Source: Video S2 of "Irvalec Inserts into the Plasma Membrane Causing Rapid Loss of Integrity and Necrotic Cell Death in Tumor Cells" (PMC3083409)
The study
Irvalec (elisidepsin, PM02734) is a synthetic cyclodepsipeptide related to the marine natural product Kahalalide F. The authors treat human tumour cell lines with it and use microscopy, dye and enzyme assays, calcium imaging and electrical recording to ask how it acts on cells.

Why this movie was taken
It follows phase-contrast filming of treated cells, this time with a fluorescent membrane label. A549 human lung cancer cells were pre-treated with AlexaFluor 488-conjugated cholera toxin β-subunit (green), used to label the plasma membrane, and then treated with 10 µM Irvalec. Single panel, one colour; the paper does not identify the green signal inside the cells. The printed clock runs from 0 to 180 sec over 91 frames, so about 2 s per frame if evenly spaced. The exact moment of drug addition relative to 0 sec is not stated. There is no scale bar and no untreated control in this file.

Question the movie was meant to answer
Does the labelled plasma membrane change after Irvalec is given and, if so, how, when and in which cells?

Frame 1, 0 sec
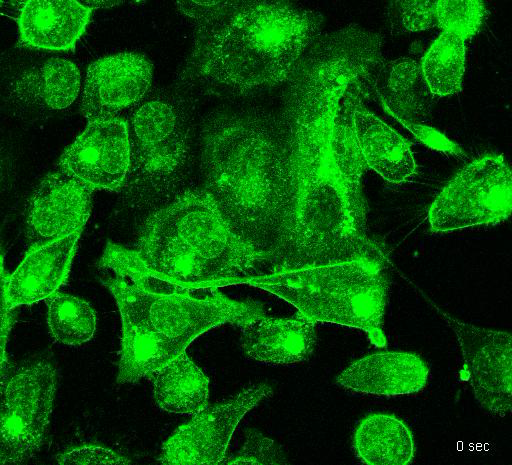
These are A549 lung carcinoma cells, each bounded by a plasma membrane that holds ion gradients and is anchored to a cortical actin network, which sets its contour. Cholera toxin β-subunit binds mainly the ganglioside GM1 in the outer leaflet, so the label traces cell edges, the junction where two spread cells meet, and the fine fibres that tether cells to the substrate and to neighbours. In other cells, bound toxin subunit is endocytosed and carried back to the Golgi. The intense spot beside many nuclei is therefore probably Golgi or recycling endosomes, and the scattered puncta probably endosomes. The faint nuclear rims could be nuclear envelope and ER, but the internal signal is unidentified.

Irvalec is an amphipathic, lipid-bearing peptide, so the membrane is a plausible direct target. If it disturbs lipid packing, permeability or cortical attachment, the surface could bleb, swell or rupture within seconds to minutes.

At 0 sec most cells look intact: they are spread or compactly rounded, with smooth, continuous margins and clear nuclei. Only a few small rounded bodies sit at cell edges, already present and of unknown origin. Labelling varies widely between cells, probably from differences in GM1, uptake and focal height. Because the moment of dosing is unknown, this is a reference state, not a proven untreated one.

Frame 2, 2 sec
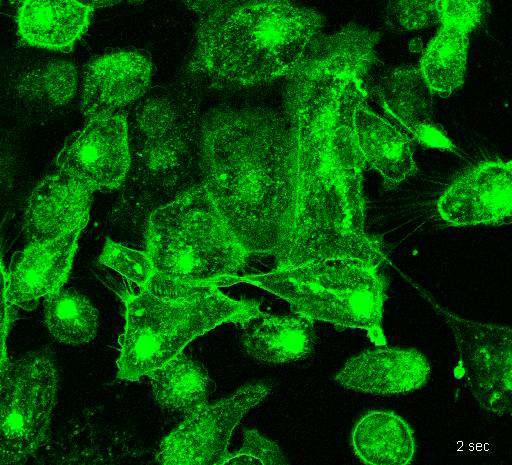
Several A549 cells now carry small, thin-walled rounded protrusions beyond margins that were smooth before. They are clearest on the cells along the left side, at the base of the compact upper-right cell, and at a corner of the spread junction cell. They look like early blebs: membrane lifting off the cortex and pushed out by internal pressure, probably because Irvalec has weakened membrane–cortex attachment or let in ions and water. The response is uneven, as the isolated round cell near the bottom keeps a smooth rim.

Much of the rest is probably a lower focal plane: nuclear rims fade in many cells at once while basal edges and substrate fibres sharpen. The large right-hand cell's tip also lies further back, with fibres ahead of it, so it may have retracted. So much change in 2 s suggests a refocus or an unrecorded pause, possibly for dosing, so bleb onset cannot be timed precisely. The perinuclear signal persists.

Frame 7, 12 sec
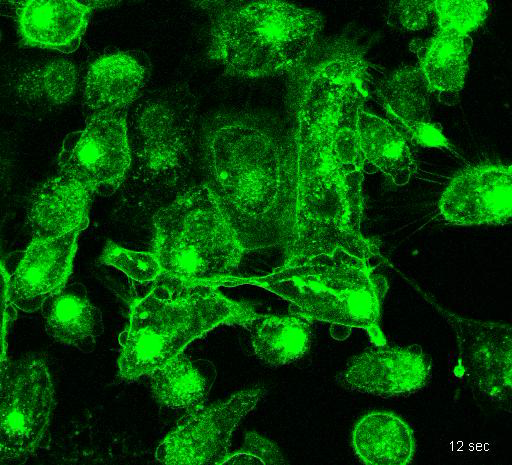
The A549 cells are now blebbing actively: protrusions seen at 2 sec have enlarged, and new ones have appeared at several margins. The spread junction cell pushes out a rounded bleb from its lower edge and another beside its bright perinuclear spot. Cells along the left side, several rounded cells and the small cell beside the tall central one also carry wider blebs. The 4 sec picture repeats the 2 sec one, so growth is recorded only from 6 sec, but it then continues through each picture to 12 sec, which strengthens the case for true blebbing over refocusing alone. Thin labelled walls around dim, puncta-free interiors suggest membrane lifted from the cortex and filled with fluid but few organelles. Ion and water entry through Irvalec-altered membrane could drive this, though neither is measured here. No clear bleb retraction is visible yet.

Some spread edges look ragged and drawn in, while an oval contour emerges in the flat central cell. Cell-body rounding or a higher focal plane could explain both. The isolated bottom cell remains smooth, so responses still differ.

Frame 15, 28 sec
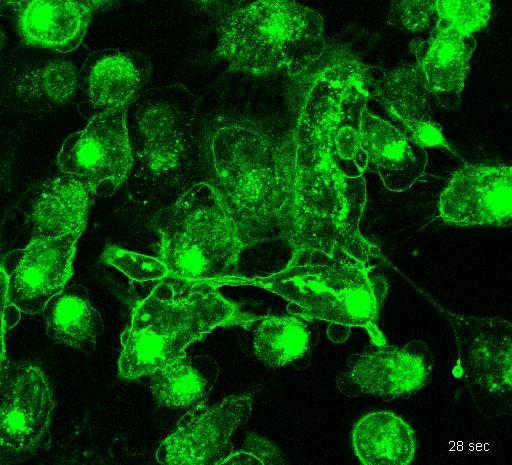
The A549 cells are moving from many small blebs to fewer, broader ones as membrane detachment spreads along their margins. The small cell beside the tall central cell shows this best: two separate bulges at about 20 sec share one wide contour by about 24 sec, which then enlarges more slowly and keeps a notch where a fibre still tethers it. Neighbouring blebs probably merge as the cortical attachments between them give way. The tall cell's flank and the uppermost cell's side also bulge into smooth arcs, and the oval cell above the smooth round one gains blebs at both ends. Continued fluid entry could inflate them, but the label shows only membrane shape.

Spread areas are withdrawing too. The gap beneath the flat central cell widens steadily, and the tapered bottom cell loses its pointed tip, favouring real retraction over refocusing there. Adhesion loss, contraction or membrane drawn into blebs could each contribute.

The junction cell's lower bleb grows only a little, and the isolated round cell stays smooth. No bleb clearly retracts, though in other cells cortex rebuilding and retraction often take 1–2 minutes (PMC4632591).

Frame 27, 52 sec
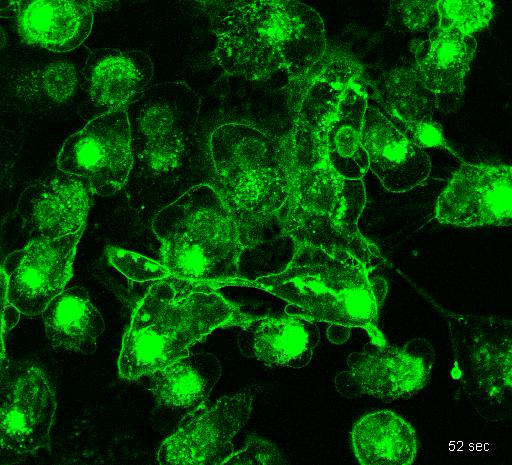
The A549 cells keep converting local blebs into broad membrane lobes. The cell with the bright perinuclear spot just above the junction shows the sequence best: a bleb at its apex and a fainter one on its upper side meet under one continuous contour at about 40 sec, and the remnants between them fade as they become a wide dome by about 50 sec. The dome then changes little. The cortical anchors between the blebs probably fail, and growth slows as the available membrane is pulled taut or the pressure driving it falls.

On the left, the angular cell's round basal bleb flattens into a smoother outer margin, which fits merging better than retraction because the surrounding edge stays expanded. Beside the tall cell, the small lower bleb enlarges and its partition fades. Puncta stay largely around the nuclei, so the lobes probably fill with organelle-poor fluid.

The label still traces continuous lobe walls, so no gross rupture is visible, although molecular-scale permeability cannot be excluded. The junction cell's lower bleb is stable, and the isolated round cell remains bleb-free, though slightly wider and less evenly round, which might be mild swelling.

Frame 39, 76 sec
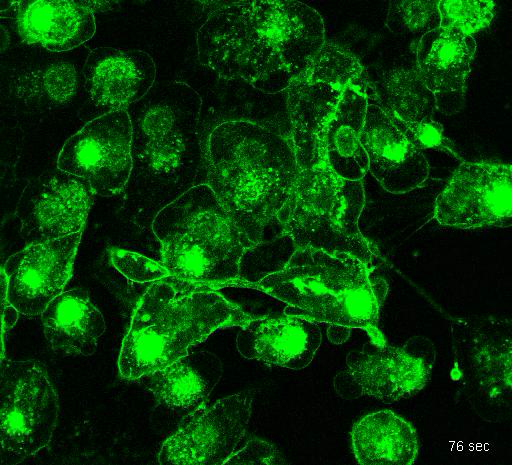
The A549 response is now reaching cells and margins that had lagged, as membrane lifts along broad fronts rather than at single points. The uppermost cell shows this best: from about 60 sec, arcs of membrane emerge beyond its ragged lower and left edges, and by 76 sec they form one wide, smooth contour around a puncta-poor rim. Failure of cortical anchors along most of its margin, with fluid filling the space, would explain this, but neither is measured. A new site also opens on the small bright cell beside the large right-hand cell, where a low hump rises on the tether that joins them.

In the centre, the flat oval cell and its tall neighbour gain distinct, rounded facing borders where a diffuse zone lay between them. They are probably thickening and bulging against each other, although a small focal rise could add to this. The lower-left cell's contour also smooths and widens, and the compact upper-right cell's blebs on its left side blend into one margin, while the bleb on its other side stays separate.

Earlier lobes, including the dome above the junction and the junction cell's lower bleb, have largely plateaued without clear retraction. Lobe walls stay continuous. The isolated round cell still forms no discrete bleb, but its outline has become angular and it is about a tenth wider than at 12 sec, so it is probably swelling too.

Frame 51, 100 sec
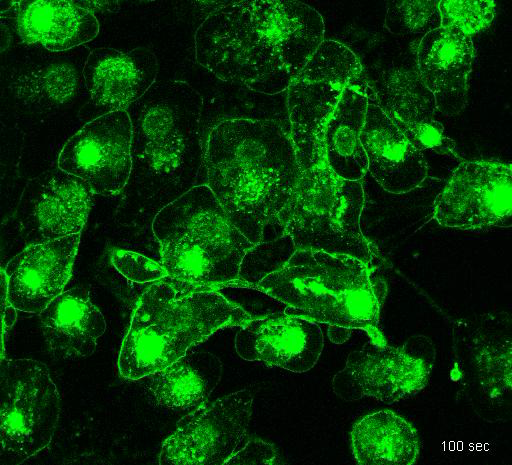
The A549 cells around the tall central cell are now lifting membrane along whole sides, a change already seen in the uppermost cell. The cap above the tall cell shows this best: its diffuse, ragged outline gives way to a smooth dome from about 80 sec, and the strip below it gains a continuous outer border over the same period. Cap and strip may be parts of one spread cell. The flat central cell fills out until its rounded top looks squarer, probably because swelling cells are pressing against each other. Sharper borders could partly reflect a focal shift, but the uneven outward movement cannot.

Older blebs keep growing and merging in places. The cell beneath the junction pushes out its larger lobes again, and the waist between them becomes shallower. On the cell above the smooth round one, neighbouring side blebs begin to join, while the rounder bleb at its end stays distinct. The partition at the base of the compact upper-right cell persists, so some anchors between cell body and lobe still hold. On the small bright cell, the hump on the tether becomes a walled bleb and a second swelling appears on the tether's opposite side.

The junction cell's lower bleb and the dome above it hold steady, and puncta still cluster near nuclei. The isolated round cell forms no discrete bleb, and no gross rupture is visible anywhere.

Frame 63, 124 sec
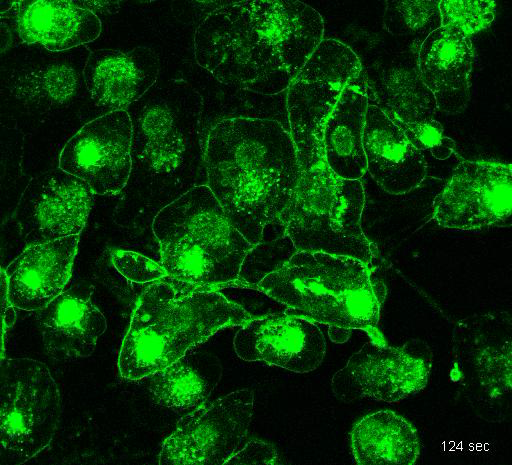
The A549 response is slowing: most membrane lobes now hold their size, while a few margins are still giving way. Limited spare membrane or a falling pressure difference could explain the plateau, and the label cannot separate them.

Two cells are still changing clearly. The cell beneath the junction loses the waist between its two larger lobes by about 112 sec, leaving one broad crescent, which is direct evidence of bleb merging. On the small bright cell, the swelling beneath the tether sharpens into a thin-walled round bleb beside the one already present on its other side, so detachment begun earlier is still advancing two minutes into the recording. The tapered bottom cell's ragged tip becomes a smoother, blunter margin, probably as membrane lifts there too, and the strip beside the tall cell bows out slightly.

Above the smooth round cell, two side blebs join into a smooth slope. The bleb at this cell's opposite upper end held its height until about 116 sec, then begins to sink and fade, losing roughly a fifth of its protrusion by 124 sec. Loss of pressure, fluid shifting to other lobes, membrane recapture or a local change in focus could each cause this. Puncta remain largely perinuclear and most lobe walls continuous, so there is no gross rupture. The isolated round cell still forms no discrete bleb.

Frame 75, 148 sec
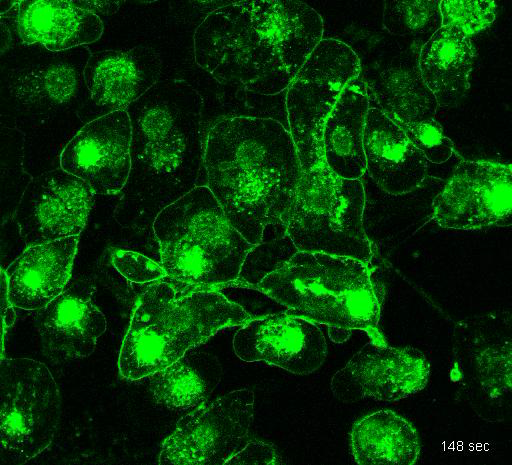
The A549 response has largely plateaued, but two lobes now shrink while a few others still grow. Above the smooth round cell, the bleb at the cell's upper end collapses from its full height to about a third of it between about 120 and 136 sec, leaving a low, sharp-walled bulge. The compact upper-right cell's lower lobe follows, its outer wall moving back toward the cell from about 128 sec and losing roughly a third of its protrusion. Walls that move inward show more than dimming, and neighbouring lobes hold their positions, so a general focal shift is unlikely. Leakage or fluid shifting into other lobes could deflate them quickly; cortex-driven retraction is possible, although in other cells it usually takes 1–2 minutes (PMC4632591).

The bleb on the small bright cell widens by about a third while keeping a thin, continuous wall and a puncta-free interior, as expected if fluid is still entering beneath freed membrane. The lobed cell beneath the junction and the upper-left cell's side lobe expand slowly, perhaps because little slack membrane remains.

The junction cell's flank bleb also dims, which could be membrane leaving the focal plane. Puncta remain mostly perinuclear, no gross rupture is visible, and the isolated round cell forms no discrete bleb, so the unequal response persists.

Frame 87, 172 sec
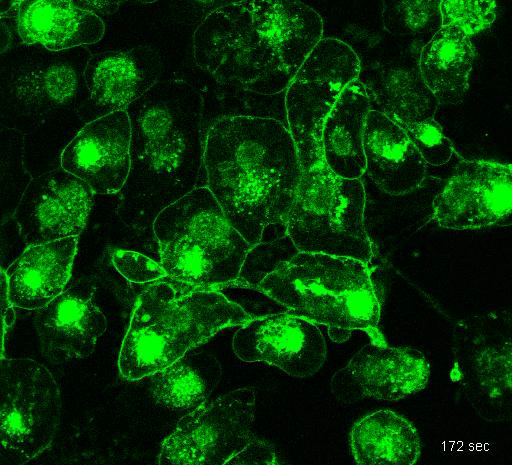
The A549 cells are now close to a mechanical standstill: almost all lobes keep the shapes they had reached, and what growth remains is slow and confined to a few freed stretches of membrane. The bleb on the small bright cell widens by about another tenth, and the larger lobe of the cell beneath the junction and the upper-left cell's side lobe each extend only slightly. That fits residual fluid entry against membrane with little slack left, although pressure and ion flow are not measured here.

The two lobes that had begun to shrink do not recover. The one above the smooth round cell stays as a low bulge, and the compact upper-right cell's lower lobe draws in slightly further before levelling off. Most other lobes do not shrink back. Cortex-driven retraction in ordinary blebbing often takes a minute or two, and many of these lobes have lasted longer, so most have probably not rebuilt a contractile cortex beneath them. The uppermost cell's lower-left wall dims without moving inward, which could be bleaching or a small focal shift.

Most lobe walls remain traceable and puncta stay perinuclear, so there is still no gross rupture. The isolated round cell forms no discrete bleb, but without dose timing or a control its weaker response is unexplained.

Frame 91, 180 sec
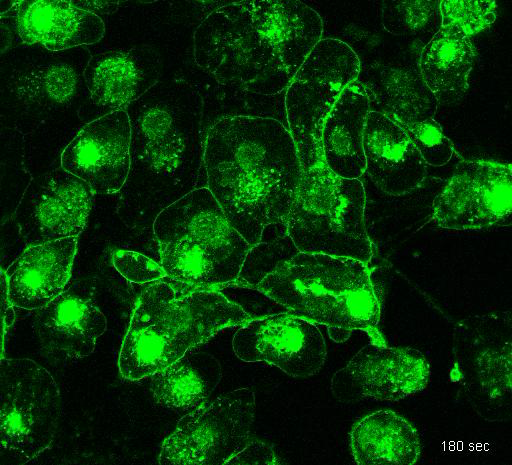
The A549 cells do not visibly change shape over these last 8 seconds. The last growing sites, the bleb on the small bright cell and the larger lobe of the cell beneath the junction, keep nearly the same outlines, but they had been creeping so slowly that 8 seconds is too short to show whether they have stopped. Driving pressure and membrane tension may be close to balance. The junction cell's flank bleb, which had dimmed earlier, now has only a blurred wall; it may have left the focal plane or partly deflated.

Most lobes formed within the first minute remain expanded, so these cells have largely not pulled their membrane back in the way ordinary blebbing cells usually do. The exceptions are the two that shrank after two minutes, above the smooth round cell and on the compact upper-right cell, and they stay low. Failed cortical reattachment is a likely reason for the persistence of the others, but actin is not labelled. Most walls remain continuous and puncta perinuclear, so the recording ends with extensively lifted membranes but no gross rupture; smaller leaks cannot be excluded. The isolated round cell never forms a discrete bleb, though it ends wider and more angular than it began, and without an untreated control the film cannot by itself attribute the response to Irvalec.

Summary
An A549 cell's shape depends on a plasma membrane that balances ions and water and is anchored to a contractile actin cortex. Cholera toxin β-subunit labels membrane mainly through GM1. At 0 sec most cells were spread or compact with smooth edges. Thin-walled blebs appeared by 2 sec, during a probable refocus or pause, and were widespread by 12–28 sec as spread margins withdrew. Between 28 and 112 sec, blebs enlarged and merged, and membrane lifted along whole cell sides, giving smooth lobes around organelle-poor space. Growth then slowed in most cells, although the small bright cell's tether bleb, first seen as a hump by 76 sec, kept widening. Two lobes shrank after about 120 sec, one of them to about a third of its height within roughly 16 sec, but most expanded margins did not retract. Shapes were nearly static by 172–180 sec, with no gross rupture visible. Failed cortical anchoring plus ion and water entry through Irvalec-altered membrane is a plausible cause, but the movie measures neither cortex nor permeability.

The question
The movie answers partly. It shows clearly that the labelled membrane changes: smooth contours at 0 sec carry many blebs by 28 sec, broad lobes by 76 sec, and merged, rounded margins by 148–180 sec. Most cells respond, but at different times and to different extents; the isolated round cell near the bottom never forms a discrete bleb, only a wider, more angular outline. Timing is known only on the movie clock, because the moment of dosing is not given, the 0–2 sec change probably includes refocusing or a pause, and the 4 sec picture repeats the 2 sec one. Without an untreated control the movie alone cannot prove that Irvalec caused the change or identify the mechanism. The study's companion films support a rapid permeabilising effect: at the same dose, A549 nuclei begin to take up propidium iodide at about 25–30 sec on that film's clock, and calcein-loaded cells lose their dye one by one over minutes. At 5 µM, cells given zinc mostly stay dye-free and keep their shape under the same filming. Later work from the field proposes that elisidepsin assembles in the membrane through glycosylceramides (PMC4608773).

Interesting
First, the isolated round cell widens by roughly a seventh between 0 and 180 sec, mostly by about 120 sec, without a discrete bleb. A darker, label-poor rim opens beneath its membrane, so it may be swelling while its cortex largely holds, and swelling and blebbing might be separable. Confidence is low to moderate, since focus also changes width; z-stacks with a volume dye and an actin reporter would test this.

Second, puncta and the intense perinuclear signal stay near nuclei while membrane moves outward. A cytoskeletal network may hold organelles back as fluid fills the lobes. The separation is clear, but its cause is uncertain; imaging actin, intermediate filaments, a Golgi marker and a cytosolic dye would test it.

Third, neighbouring blebs lose the boundaries between them, and most resulting lobes persist, yet two lobes shrink soon after two minutes. The faster of them shrinks more quickly than cortex-driven retraction, which usually takes 1–2 minutes (PMC4632591), so it may have lost pressure by leaking or by passing fluid to other lobes. Confidence is moderate for merging and shrinkage and low for the causes; live ezrin, actin and myosin reporters, with osmotic shifts, a permeability dye and drug washout, could separate cortical failure, sustained swelling and leakage.

